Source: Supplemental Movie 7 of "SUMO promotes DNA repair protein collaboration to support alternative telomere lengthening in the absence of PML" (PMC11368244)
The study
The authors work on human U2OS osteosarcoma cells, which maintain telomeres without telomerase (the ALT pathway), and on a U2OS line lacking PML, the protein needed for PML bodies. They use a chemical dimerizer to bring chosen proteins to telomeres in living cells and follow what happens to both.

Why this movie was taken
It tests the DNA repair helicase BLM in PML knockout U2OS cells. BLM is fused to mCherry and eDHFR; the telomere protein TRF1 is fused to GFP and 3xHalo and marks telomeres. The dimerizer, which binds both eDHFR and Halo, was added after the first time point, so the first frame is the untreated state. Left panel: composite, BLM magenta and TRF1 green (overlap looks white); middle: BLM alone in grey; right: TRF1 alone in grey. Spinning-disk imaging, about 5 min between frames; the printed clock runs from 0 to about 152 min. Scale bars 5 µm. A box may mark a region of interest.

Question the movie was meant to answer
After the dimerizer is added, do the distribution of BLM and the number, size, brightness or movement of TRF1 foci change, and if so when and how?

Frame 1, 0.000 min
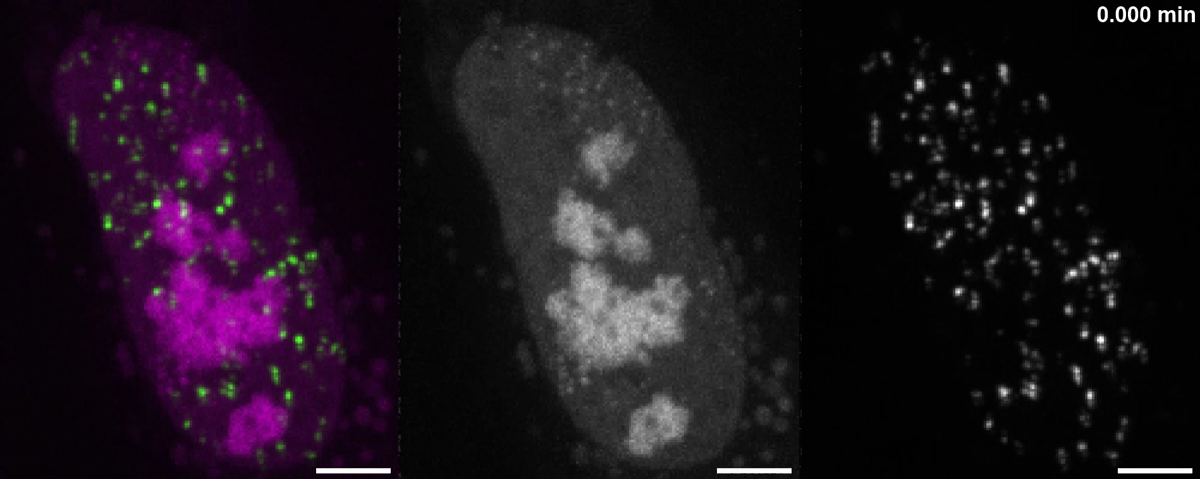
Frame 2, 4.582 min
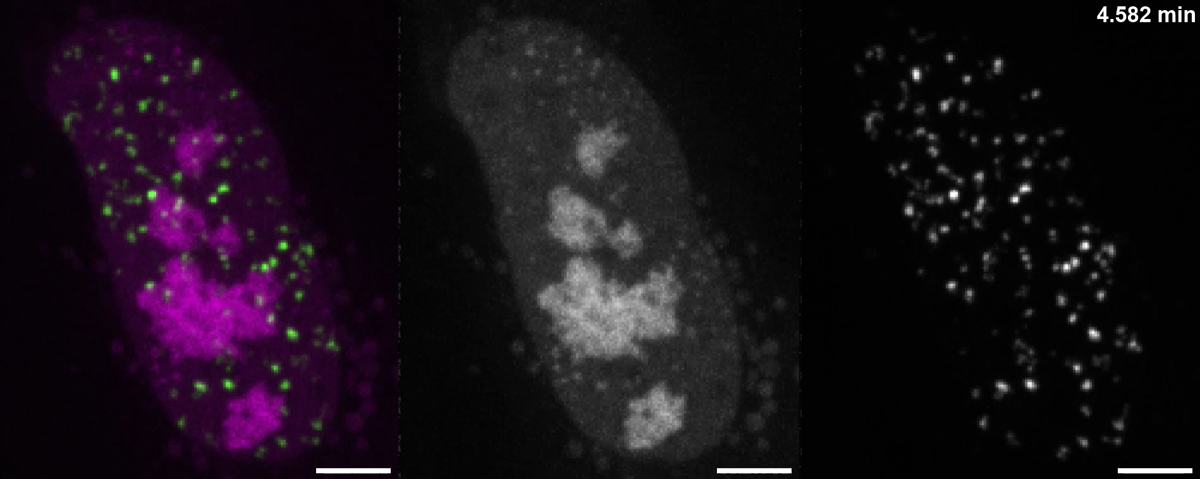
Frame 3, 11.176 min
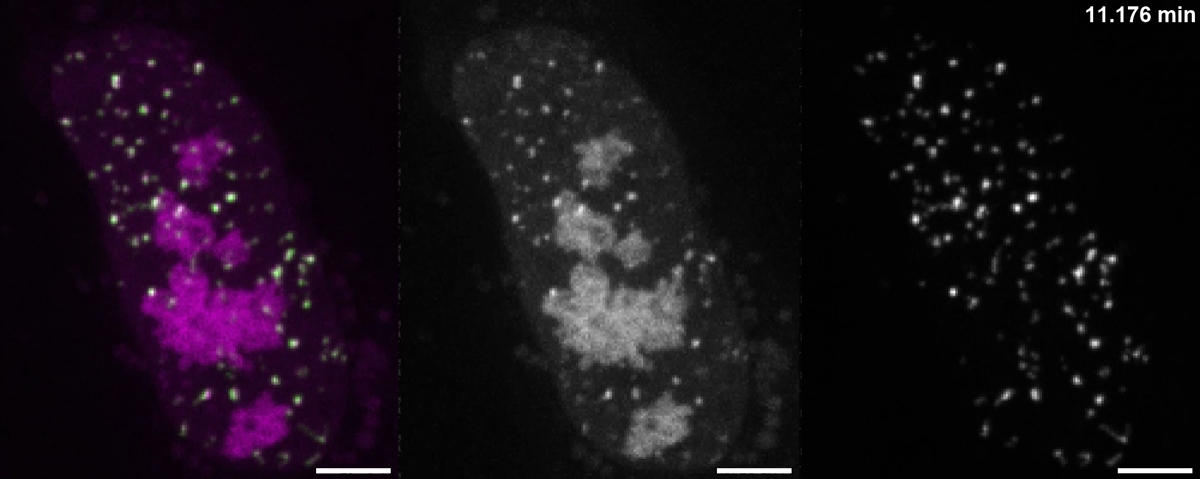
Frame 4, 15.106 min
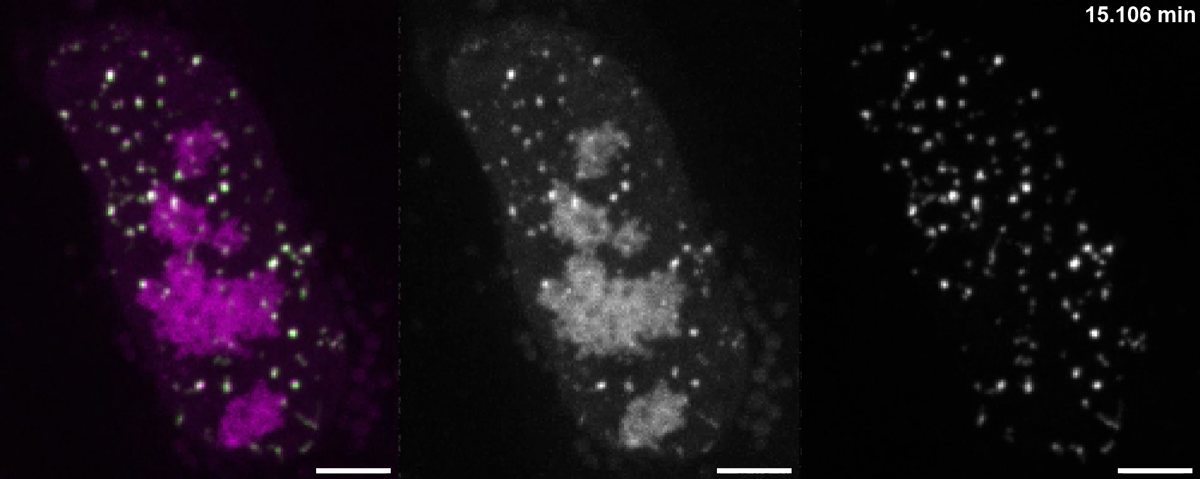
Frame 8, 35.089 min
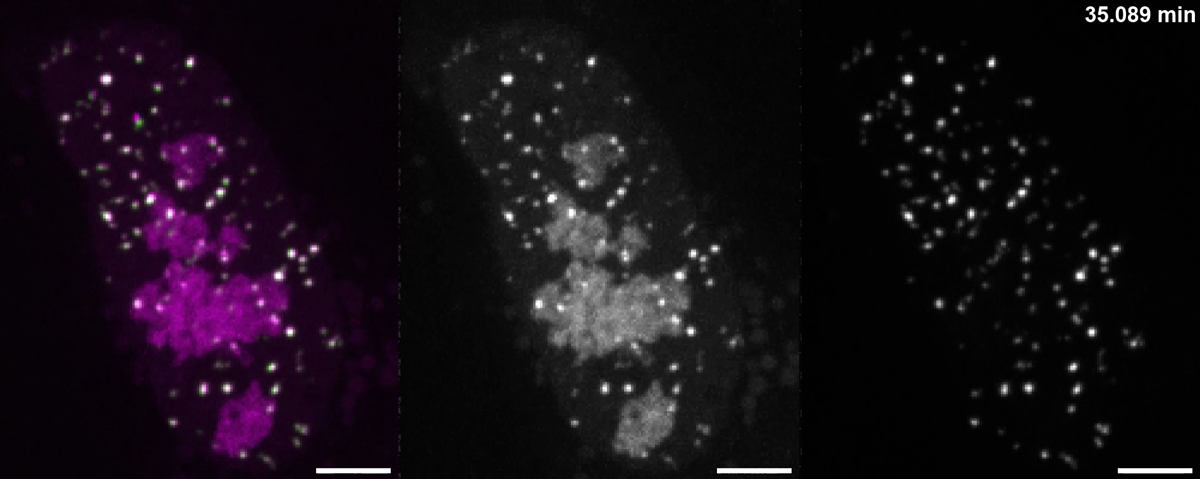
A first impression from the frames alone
TRF1 chains present before BLM loading straighten into threads as BLM arrives, then shorten or break into puncta. Seen: bent chains or tails are present at 0-4.6 min, straight or angled threads at 11-20 min, and the lower thread becomes separate puncta by 35 min. Inference: telomeric chromatin at these sites is already extended or linked, perhaps as recombination intermediates or chains of closely spaced telomeres in PML-null ALT cells, and may be put under tension or remodelled as BLM loads. The coincidence with capture is suggestive, but there is no pre-treatment time series and some early elongation is motion during acquisition.

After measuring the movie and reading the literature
A few telomeres look like micron-long threads
In one living cancer cell three chromosome-end signals appear as threads about two micrometres long, two already extended before the repair helicase had loaded and one clear over an hour later, so the helicase is not shown to cause, straighten or break them.

The tests that would settle cause cannot be run: there is no imaging series before dimerizer, no BLM-free control and no raw 3D stack. What follows is one cell and three thread-like objects.

Most TRF1 foci are round. Near the lower right nuclear edge, however, a smooth V is visible at 11, 15 and 20 min, and the same outline appears in the BLM panel. Motion would not draw one V in two channels on three visits, so it is a physical structure. Frame 1 is smeared vertically, and some 'chains' at time zero are motion.

The first reader proposed that BLM arrival straightens threads, which then shorten or break. BLM is barely above surround at 4.6 min (ratio 1.24) and loaded by 11 min (2.16). The V does first appear at 11 min, which fits. But the lower object already spans 1.9 um at 4.6 min against 2.2 um after. The middle structure is about 2.6 um at the start, longest at 20-25 min, and still present, branched, at 152 min. A third thread is clear at 80-95 min. No object clearly breaks: of the 'puncta' at 35 min one was already separate, and the others are one focus at 40 min.

What the lower object does is compact. Its TRF1 flux is steady (CV 0.09, the same as the median of 36 compact foci) while its peak brightens; brightening of that size also occurs at the edge of the range for compact foci, so it proves little alone. Its flux is within that of single round foci. One long telomere or a joined pair is a fair inference, not shown. It later grows only short tails, so reversibility is not established.

Is it BLM-specific? A single normalised counter gives dim elongated objects at 1-3% of objects in the BLM, Rad51AP1, Rad52 and SUMO3-mutant movies, before and after dimerizer, and 3-6% with SUMO3. It cannot separate threads from rows. By eye, smooth threads are clear in none of those four. Other counts fell over time in the BLM movie, so compaction by BLM is not excluded.

Supplemental Fig. S8A shows this same cell; no thread is resolvable or marked, and S8B plots intensity and number only. The text describes round, fusing foci. The nearest paper opened, STORM of fixed HeLa telomeres, reports plastic shapes at far smaller scale. What is left as new is modest: micron-long TRF1 threads in one living PML-null ALT cell.

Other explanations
1. Motion during acquisition: true for part of frame 1 (also Rad52 frame 1), but cannot give the same V in three frames and two channels. As cause of the f3-5 thread: 5%.
2. Several telomeres in a row or overlapping in projection: likely contributes to the beaded, branched middle structure and to the upper-left one beside a bright focus; against it for the lower one are its smooth profile and single-focus flux, though flux alone cannot count telomeres. 25%.
3. BLM straightens then breaks threads: for it, the V is first seen at 11 min as BLM loads; against it, extension precedes loading, the middle thread persists, 0 of 3 clear breaks, no BLM-specific change in fraction. 5-8%.
4. BLM loading compacts threads: for it, one absolute-threshold count falls from 9-16 per frame (f1-8) to 3-8 after, and the lower object compacts; against it, the normalised counter shows no fall in the BLM movie, so the fall may come from threshold, motion or bleaching. 15%, compatible with the best explanation.
5. Recombination links: not testable here.

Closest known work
PMC5393052 (opened at passages) is the nearest opened: STORM of fixed HeLa telomeres, ovoid with considerable shape plasticity, larger ones attributed to telomere associations. Same: telomere shape is plastic. Left as new: micron-long TRF1 threads in living PML-null ALT cells, seen in 1 cell. PMC2585561 (search opening only): rapid, heterogeneous motion of telomeres in live human cells; motion, not shape. PMC11368244 (source, opened): same movie, foci and fusion only. PMC11871798 (search opening only): BLM review, required for length maintenance or clustering in ALT.

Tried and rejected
My earlier wording 'reversible' is withdrawn: 0 of 3 objects were seen to re-extend fully. Hessian ridge counter missed the visible V, so unused. First line filter returned nothing. Shorter line filter fires on doublets and the drawn box; the stricter one (BLM 21 to about 5, Rad51AP1 11 to about 5, Rad52 24 in its smeared f1 then 8 to about 1) had no check picture; both fall over time, against the flat result of a check. A check's counter misses the upper-left thread at f18-20, where it touches a bright focus, and had no check picture. Display is partly saturated (57-168 pixels per frame).

